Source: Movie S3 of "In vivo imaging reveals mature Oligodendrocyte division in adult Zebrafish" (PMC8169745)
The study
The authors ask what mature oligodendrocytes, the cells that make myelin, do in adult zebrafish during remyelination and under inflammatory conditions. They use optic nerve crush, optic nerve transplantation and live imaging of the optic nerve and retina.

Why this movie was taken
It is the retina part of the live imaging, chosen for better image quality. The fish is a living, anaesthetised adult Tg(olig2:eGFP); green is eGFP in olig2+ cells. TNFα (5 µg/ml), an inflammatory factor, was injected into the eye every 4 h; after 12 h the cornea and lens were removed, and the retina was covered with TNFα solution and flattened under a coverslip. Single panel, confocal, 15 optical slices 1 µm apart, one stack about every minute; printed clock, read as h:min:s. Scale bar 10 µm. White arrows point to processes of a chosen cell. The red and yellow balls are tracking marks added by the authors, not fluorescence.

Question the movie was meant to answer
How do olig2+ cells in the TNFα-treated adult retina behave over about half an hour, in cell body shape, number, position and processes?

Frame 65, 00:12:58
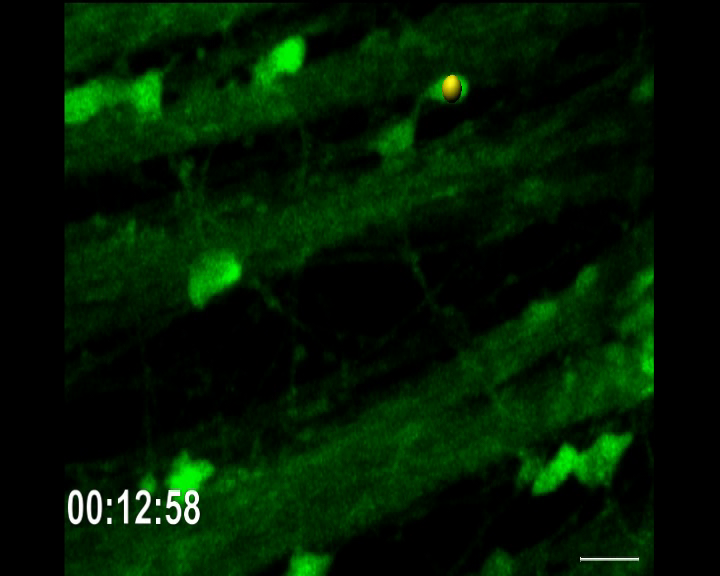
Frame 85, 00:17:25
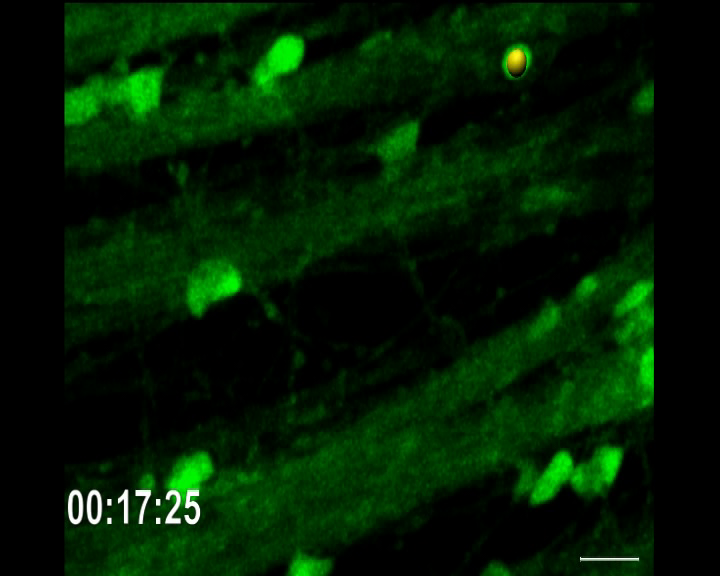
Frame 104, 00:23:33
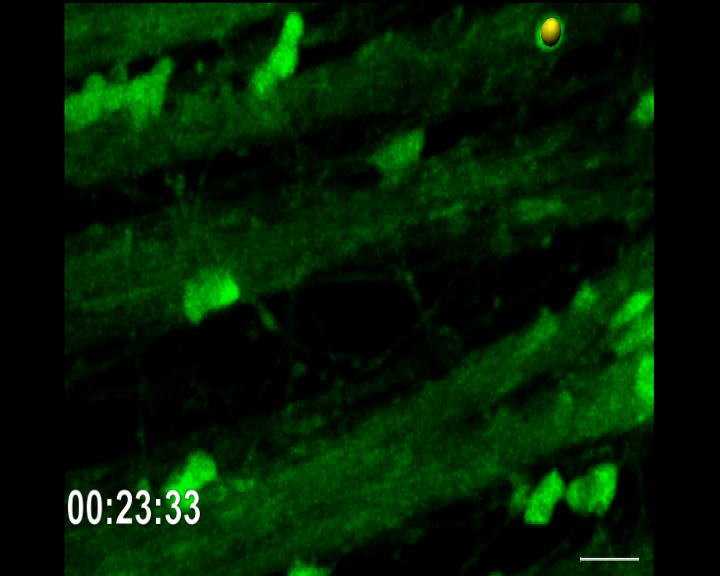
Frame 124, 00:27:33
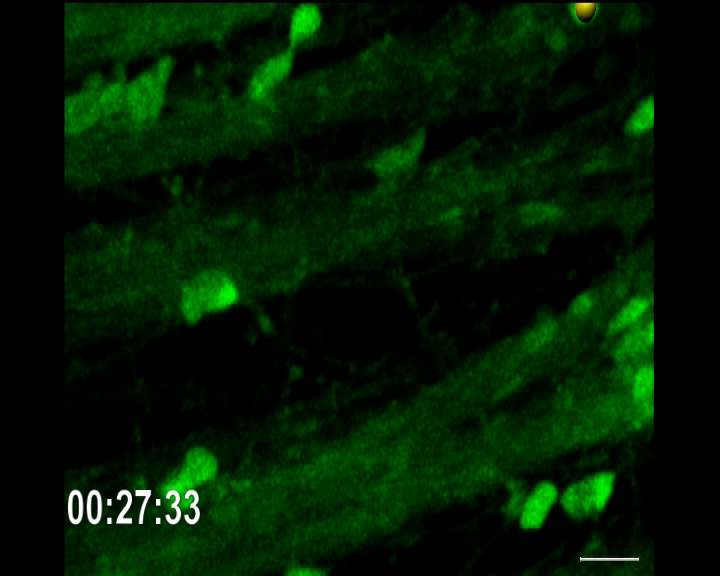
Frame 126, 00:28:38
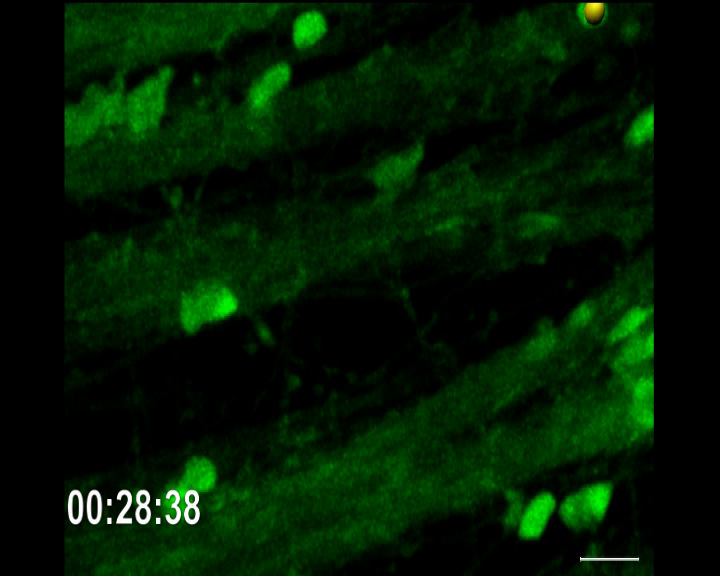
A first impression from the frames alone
A released, rounded, apparently process-free eGFP body travels tens of micrometres at up to about 3 µm/min. Seen: after the thread is lost the front body moves along the upper bundle to the field edge, ending roughly 45 µm from its stationary partner, at uneven speed and against the tissue drift. No leading process shows around the tracking mark. Knowledge: oligodendrocyte precursors usually migrate with a leading process and more slowly than this; rounded fast movement is more typical of amoeboid cells such as leukocytes or activated microglia. Inference: an olig2+ product may switch to amoeboid migration under inflammation, or the eGFP may be a fragment carried inside an unlabelled phagocyte.

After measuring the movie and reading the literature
Freed green cell body glides along nerve-fibre bundle
In an inflamed adult zebrafish retina, one small green body pinches off a myelin-making cell and ends about 40 micrometres away some 19 minutes later; the authors already report and plot this as a migrating daughter cell.

What could not be tested comes first: these files hold no nuclear or macrophage marker, no unmarked raw stack and no vehicle-treated retina. The identity of the body, the role of TNFα and the mode of migration are therefore open.

What is seen is one event. An eGFP body leaves the marked oligodendrocyte; the thread stub is visible at frames 68-69 and gone by 73. It then follows the fibre bundle while the tissue drifts the other way. Separation ends at 45 µm with square pixels, or about 41 µm after correcting an apparent 1.34-fold vertical stretch. Three steps reach 2.9-3.1 µm/min, but the mean while crossing the field is about 1.5, falling to about 0.5 near the edge, where the mark is clipped.

The shape claim is weaker. Fig 4A at 14:03 shows the body unmarked, as a tapered ovoid; it becomes nearly round later at steady area. No process dominates ahead of it in 9 of 9 frames. A synthetic process is found in 7 of 9 frames when bright but in only 2-3 of 9 when dim, so only a bright long process is excluded.

Fast travel is not the rule. A second body released in the same field separates at 0.66 µm/min, the body in Movie S2 hardly moves after separating, and that in S1 is lost from focus. The paper's own three daughters include one at about 15 µm/h. So release under TNFα does not by itself bring fast movement, and releases also occur in movies not described as TNFα-treated.

The best reading (inference, about 0.65) is a whole motile olig2+ cell, either born from the marked cell or previously stacked on it. Two of three other separations split projected area almost equally, which suits two cells; S1 splits unequally and speaks against it. Cargo in a phagocyte, or a fragment, remains possible. Speed does not decide: the authors call theirs similar to larval OPCs, and a zebrafish horizontal cell spans 0.06-4.44 µm/min.

The source paper already reports the event: 27.4 µm at 23:33, against 28.8 µm here, with this cell's displacement in Fig 4D, daughter speeds in Fig 4E and a mean of 1.6 µm/min in the Discussion. What is left is a remark on shape and an untested guess about migration mode, so interest is low.

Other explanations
1) eGFP cargo inside an unlabelled phagocyte. For: compact, fairly fast, surgically opened and inflamed eye; zebrafish leukocytes hold fluorescent debris (PMC4073275). Against: body and partner stay joined by a thread for several minutes; single smooth body of constant area. About 0.15.
2) Amoeboid switch of an olig2+ product. For: compact body, no bright long process in 7 of 7 assessable frames, uneven speed. Against: no bleb seen, about one image per minute, centre masked, tapered ovoid in Fig 4A; the other released body in the same TNFα-treated field drifts apart at only 0.66 µm/min, and S2's hardly moves. No control separates TNFα from surgery. About 0.1, a subset of the whole-cell explanation.
3) Ordinary OPC migration with a dim or short leading process. For: a contrast of 20-40 would usually be missed; weak ahead excess at frames 73 and 93. Not excluded; also a subset of the whole-cell explanation.
4) Anucleate fragment or apoptotic body moved passively. For: small size, and S1's unequal split. Against: persistent course against drift, steady area. About 0.1.
5) Drift or mark artefact. Against: green rim moves with the mark and Fig 4A shows the bare body displaced. Under 0.02.
The remaining probability, about 0.1, is left unassigned.

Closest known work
Nearest: PMC8169745 (opened), the source itself: same movie, track and speed. Left over: only the remark on shape and the untested migration mode.
PMC8473979 (opened, passages): olig2+ OPC migration tracked in larval zebrafish; no adult release; no numeric speed in the passages read.
PMC9208757 (opened, passages): amoeboid-like migration of zebrafish retinal horizontal cells, one cell 0.06-4.44 µm/min, which brackets this body; a different, developing cell type with protrusions.
PMC4073275 (opened, passages): zebrafish leukocytes become amoeboid and contain fluorescent debris after ablation; larval brain, not olig2:eGFP.
PMC4181976 (opened, passages): live OPC and glia at motor exit points; no comparable release.
PMC4328143 and PMC8651297: search results only, not opened. Kirby 2006: known only through the source's citation.

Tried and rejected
Drift as the cause: rejected, the landmark moves the opposite way. Mark sliding without a cell: rejected by the green rim and Fig 4A. Leading-process search: nothing dominant ahead, but the synthetic test shows it misses dim processes. Second release as a repeat of fast travel: it is not, at 0.66 µm/min corrected (0.76 uncorrected). Equal area split as general evidence: S1 contradicts it. Partner centroids at 0-417 s are unreliable (ball overlaps soma) and the 453 s 'jump' is the mark changing target; neither was used. Speed as evidence for a leukocyte: not diagnostic. Numeric OPC speeds were not found in the texts opened.

